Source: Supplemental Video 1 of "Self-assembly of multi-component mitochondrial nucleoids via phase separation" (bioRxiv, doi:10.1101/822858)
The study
The authors examine how mitochondrial nucleoids (mitochondrial DNA, mtDNA, with its packaging proteins) are organised, in purified components and in cells, including skin fibroblasts from patients with the premature ageing disorder Hutchinson-Gilford Progeria Syndrome (HGPS; heterozygous LMNA c.1824C>T).

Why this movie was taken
To watch nucleoids live while the cells are stressed by the imaging light (phototoxic conditions). Live primary human HGPS dermal fibroblasts, no ethidium bromide. Magenta is MitoTracker Deep Red (mitochondria); green is PicoGreen (mtDNA). Top panel: merge; bottom panel: green alone, same field. Laser scanning confocal (LSM780); each frame is a maximum intensity projection of a z-stack, one every 30 s. The printed clock runs from 00:00 to 12:00 (min:s, consistent with 25 frames). Scale bar 2 µm. The file label and caption order give Video 1; the companion wild-type movie has the same stains and timing, so the frames alone do not confirm the genotype.

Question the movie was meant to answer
How do the nucleoids and the mitochondria around them behave over time under phototoxic stress?

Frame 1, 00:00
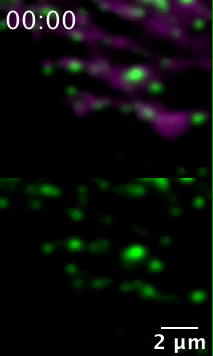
The mitochondria of this fibroblast form threadlike tubules, each carrying mtDNA packed into nucleoids, mainly by the protein TFAM. A nucleoid normally holds one or a few genome copies in a body about 100 nm across, and spacing nucleoids along the network keeps each stretch supplied with genes for respiratory-chain subunits. Nucleoids stay apart partly because the tubule is narrow and the inner membrane is folded into cristae. Here the imaging light is itself the stress: excited dyes probably generate reactive oxygen species inside the mitochondria, so the test is whether membrane shape and nucleoid organisation hold up.

At the start, the network is still largely tubular, with many separate PicoGreen-stained nucleoids strung along MitoTracker-stained strands. It is not uniform, though. One nucleoid is much brighter and over 1 µm long, well beyond blur alone, and it lies in a widened part of its mitochondrion, so it probably holds many genomes already clustered. Another mitochondrion has a bulb nearly 2 µm wide with little mtDNA signal, next to a compact nucleoid. Several nucleoids have little MitoTracker around them; their mitochondria may be thin or weakly polarised, or may have moved between channel scans. One frame cannot tell whether these swellings predate the illumination.

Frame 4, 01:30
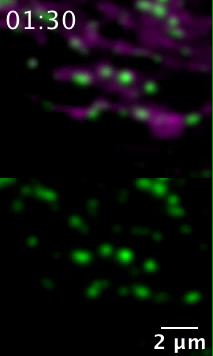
The nucleoids are regrouping within minutes, both joining and separating, while the mitochondria stay mostly tubular. The large bright nucleoid stays a single elongated body until 01:00, then by 01:30 is a smaller bright spot with a second spot about 1 µm away in the same mitochondrion. The two spots together hold roughly three quarters of the PicoGreen signal of the earlier body, so it was probably at least two mtDNA bodies in close contact, more loosely held than the single cluster I suggested earlier. A nucleoid arriving from another depth remains possible. To its left, a nucleoid and its dimmer neighbour draw together by 01:00 into one elongated body; whether they fused or merely lie too close to resolve is unclear.

The membranes are moving too. A small nucleoid-bearing piece beyond the end of one tubule drifts further away. MitoTracker barely bridged that gap at 00:00, so the piece was already separate or held by a tether too thin to see, and no new fission is needed. The mitochondrion below extends a thin process. The bulb persists with little change, so widespread swelling has not begun.

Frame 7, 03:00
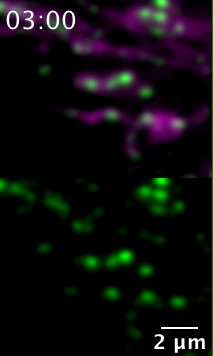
The nucleoids keep making contact without rounding into one body, which favours the loose-association reading. In unstressed HeLa cells nucleoids in one mitochondrion also attach and detach repeatedly within two minutes [PMC5595809], so such contacts need no damage. The brightest nucleoid and its neighbour touch again by 02:00, yet a second peak shows at 02:30 and a clear shoulder remains at 03:00. Their mitochondrion has meanwhile shortened from its left end by about 1 µm, so shared confinement may be enough to press them together. In the mitochondrion below, a two-lobed mtDNA signal has gathered into one compact spot, through either compaction or a turn in depth.

The membranes are remodelling more strongly. A thin tubule now runs from beside the bulb with faint nucleoids along it. In other cells the motor KIF5B pulls out such tubules and carries nucleoids with them [PMC7478960], which is likely here, though a neighbouring strand may have joined. The nucleoid beside the bulb now overlaps its edge. Near the top, several nucleoids blur together at 02:30 and separate again by 03:00, within a broader patch of MitoTracker. That may be early swelling, or tubules overlapping in projection. Most strands remain thin.

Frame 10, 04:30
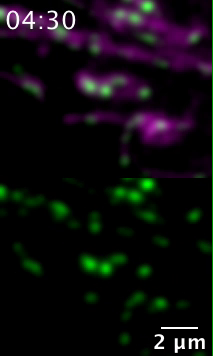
Nucleoids are being brought together as their mitochondria divide and move, still without merging. In the central mitochondrion the pair and the nucleoid to its left touch by 03:30 and form a chain of three, with separate peaks kept through 04:30. Contact lasting a minute without rounding suggests that confinement or tethering holds them, rather than rapid coalescence. The brightest position shifts from right to middle to left, so the bodies may have changed places, depth or DNA content; 30 s sampling cannot say which. Around the chain the mitochondrion is about 0.9 µm wide, and by 04:00 its membrane arches over a dimmer centre to include the fourth nucleoid on the right, so all four probably share one organelle.

Below, a nucleoid-bearing end of the tubule is separate at 03:30, probably by fission. By 04:00 it is gone from there, and one small MitoTracker-stained piece with two resolved mtDNA bodies lies beyond the chain. The fragment probably travelled about 2 µm, perhaps on microtubules, and joined the formerly isolated nucleoid. Fission thus redistributes genomes too.

On the bulb, the two nucleoids approach by 04:00, and by 04:30 one lies over its middle. The bulb looks more irregular, but most mitochondria remain tubular.

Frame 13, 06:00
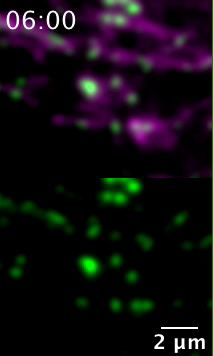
Two nucleoids in the central mitochondrion now appear to coalesce, the first contact here followed by rounding. The left pair of the chain becomes one elongated, brighter mtDNA body by 05:00, then shortens from about 1.5 to 1.25 µm by 05:30 and keeps a single peak. Its PicoGreen signal is about the sum of the two, as expected if their DNA combined. That is what liquid-like bodies do as surface tension rounds them, so my earlier view that contacts were only loose tethering is too restrictive. Tight packing below resolution, or overlap in depth, could look similar.

The mitochondrion rounds up around the merged body, but mainly afterwards. It is about 0.9 µm wide when the pair merges, no wider than at first contact, and about 1.2 µm by 06:00. So extra room does not explain why these two met, and the swelling may be a separate stress response or follow the merger. The third nucleoid draws away from the merged body, yet it and its right-hand neighbour remain on one continuous MitoTracker arch joined to the swelling, so they move apart within a shared mitochondrion.

The thin branch beside the bulb has largely withdrawn by 05:00, probably carrying its mtDNA back. Two nucleoids touch on the bulb with barely separate peaks, as do those near the top, so merging remains local.

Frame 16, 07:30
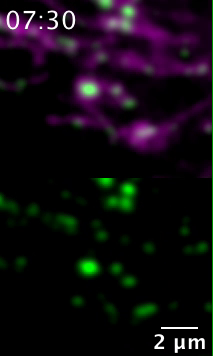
A second pair of nucleoids now seems to join, this time on the bulb. Their two mtDNA peaks become one bar by 06:30, but it stays about 1.1 µm long and twice as long as wide through 07:30. Fusion is therefore less certain than in the central mitochondrion, where the merged body keeps its single peak while its swelling grows to about 1.4 µm wide by 07:30. If both are coalescing, the slower one may be more viscous or more tethered to membrane; two nucleoids lying too close to resolve would look the same.

The central swelling has not cut itself off. A thin MitoTracker strand runs from it to the tubule below and on to the nucleoid beside the bulb, whose mtDNA signal by 07:30 is fainter and stretched along it. MitoTracker is brightening across the network, so such strands may have been present but too dim to see before. The two small nucleoids stay on their arch, joined to the swelling by membrane.

The top nucleoids crowd closer but keep separate peaks, and those in thin tubules stay small, consistent with narrow membranes limiting merging.

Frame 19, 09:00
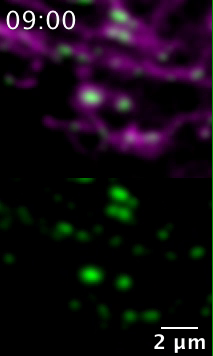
The two small nucleoids beside the central swelling now appear to coalesce, which repeats the liquid-like behaviour on a smaller scale. About 1 µm apart at 07:30, they form one elongated body by 08:00 and a single compact, rounded one by 09:00, with a PicoGreen signal close to the sum of the two. Rounding here takes about a minute, plausibly because less material has to rearrange; an elongated pair turning in depth could look similar. The membrane arch that linked them shortens into a small lobe still joined to the large swelling, so the pair met by moving along one mitochondrion, without needing a wide space. The large merged nucleoid extends a brief tail at 08:00 but stays single.

The bulb pair does the opposite: two peaks return by 08:00 and lie about 1.2 µm apart by 09:00 as the bulb lengthens. The fusion I suggested there was therefore close contact. A wide mitochondrion does not ensure merging; in A549 cells, too, nucleoids clustered in swollen mitochondria stay distinct [PMC7993880].

Near the top, another nucleoid moves in, and by 09:00 the upper pair looks like one brighter elongated body with a dim neighbour, possibly an incomplete merger. The lower pair keeps two peaks. Thin tubules still carry small, separate nucleoids.

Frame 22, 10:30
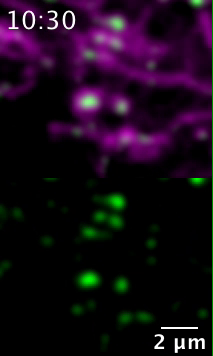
The merged nucleoids hold together while others are still being gathered, and each now sits in a swollen part of its mitochondrion. The large central body is oval at 09:00, about as wide as long at 10:00, then oval again by 10:30, always with one peak. It behaves as a deformable body, perhaps pressed by moving membrane, though tilting could contribute. Its smaller neighbour also stays single, and the lobe around it becomes a distinct swelling only in this interval, after the merger. MitoTracker across the network rises by about a third between 09:00 and 09:30, more by area than by intensity, perhaps because more mitochondria moved into the imaged depth; it is no measure of membrane potential.

Near the top, a nucleoid travels about 1.4 µm and ends about 1 µm from the lower pair, probably carried by its moving tubule. The lower pair draws slightly apart. In the upper group, the brightest body passes from left to right by 10:00, leaving a faint tail: DNA may have transferred or the bodies swapped places, so the merger I suggested remains unproven.

The bulb pair stays separate. The nucleoid beside it moves about 1.6 µm outward in a thin process, so mtDNA is still being dispersed too.

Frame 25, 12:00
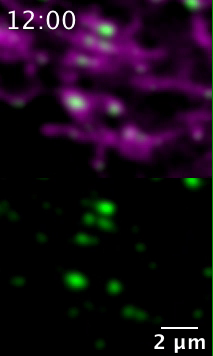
The merged nucleoids keep their identity to the end, but the large one does not settle into a sphere. It stays single and is still oval at 12:00, about 1.4 times longer than wide, while its smaller neighbour is nearly round. A simple liquid would have relaxed by now, so the large body is probably viscous, tethered to membrane or squeezed by its mitochondrion. A faint mtDNA spot lies close to the large body at 11:00, a shoulder appears on that side at 11:30, and both are gone by 12:00. It may have been absorbed, though so dim a spot could have left focus or been a brief protrusion.

The bulb pair comes back into contact by 11:30 and closes to about 0.6 µm by 12:00, still without rounding, so these contacts remain reversible or incomplete. The upper groups also keep separate peaks. The travelled nucleoid draws in a dim companion but retains a shoulder.

The central swelling stretches toward the tubule below, and a nucleoid still occupies the thin process's tip, so swollen and tubular states coexist. PicoGreen has faded by about a third since 00:00, which probably reflects bleaching, so dim nucleoids dropping out of view need not mean lost mtDNA. Overall, coalescence accompanies local swelling, but without an unilluminated control this movie cannot prove that light caused it.

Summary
MtDNA is packed with TFAM into nucleoids that are normally kept apart along narrow mitochondrial tubules. Over 12 minutes of imaging, membrane remodelling repeatedly brought nucleoids together and moved them apart. At 00:00 most were small and separate, but one enlarged nucleoid and one bulb were already present. By 01:30 the enlarged nucleoid appeared as two bodies, and by 03:30 a neighbour joined them in a chain. Two of the three appeared to coalesce by 05:00 and shortened into one compact body by 05:30, with a PicoGreen signal close to their sum. Their mitochondrion was about 0.9 µm wide at the merger and swelled mainly afterwards, to about 1.2 µm by 06:00 and 1.4 µm by 07:30. The remaining chain member and its neighbour, on the same continuous mitochondrion, joined by 08:00 and rounded by 09:00; a distinct swelling formed around them after that. Both products persisted to 12:00, the large one still oval. The bulb pair instead touched, separated by 08:00 and touched again by 11:30, and the upper groups stayed unresolved. Many thin tubules kept small nucleoids, so coalescence remained local. Surface tension probably drives the rounding; viscosity or membrane tethers probably limit it.

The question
Partly answered. Nucleoids do not stay fixed: some draw together, apparently coalesce and relax into larger, lasting bodies (03:30 to 06:00, and 07:30 to 09:00, held to 12:00), while their mitochondria go from tubular to locally swollen. This suggests liquid-like behaviour. Other contacts are reversible (bulb pair, 07:30 to 12:00), and much of the network stays tubular. In both mergers most of the swelling followed, so swelling looks more like an accompaniment than a precondition, though two cases cannot settle it. The movie does not resolve fusion from close packing or overlap in depth. Photo-oxidative stress alone is known to cause fission, thin protrusions and swelling [PMC10691360], but without a low-light control this movie cannot attribute the changes to phototoxicity. In the companion wild-type movie a large nucleoid also meets a smaller one, stays single and ends nearly round, and MitoTracker also brightens, so nothing here is clearly specific to HGPS.

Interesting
1. The bulb pair repeatedly met without lasting fusion, although the bulb was wide from the start, while the central pair merged in a mitochondrion half as wide. Space alone is therefore insufficient; nucleoids clustered in the swollen mitochondria of A549 cells also stay distinct [PMC7993880]. Surviving cristae, membrane tethers or nucleoid viscosity could resist merging. The separation is fairly certain, the cause a guess. Live super-resolution of inner membrane and TFAM, followed by electron microscopy of the same bulb, would test it.

2. Thin processes carried mtDNA outward and partly withdrew (03:00 to 05:00), and one ended with a nucleoid at its tip (09:00 to 12:00). KIF5B-driven tubulation moves nucleoids this way in other cells [PMC7478960] and may counter clustering here. Confidence is moderate for movement, low for mechanism. Label microtubules and acutely inhibit kinesin or depolymerise microtubules.

3. MitoTracker did not just persist around the merged bodies; its peak there rose about 1.6-fold by 12:00, and the whole network's signal rose about threefold, partly because more mitochondria entered view. The swellings had not visibly burst or lost the dye. They might still be polarised, but this dye can remain after depolarisation and may keep loading, so confidence is low. A reversible potential dye such as TMRM, with an uncoupler control, would test it.

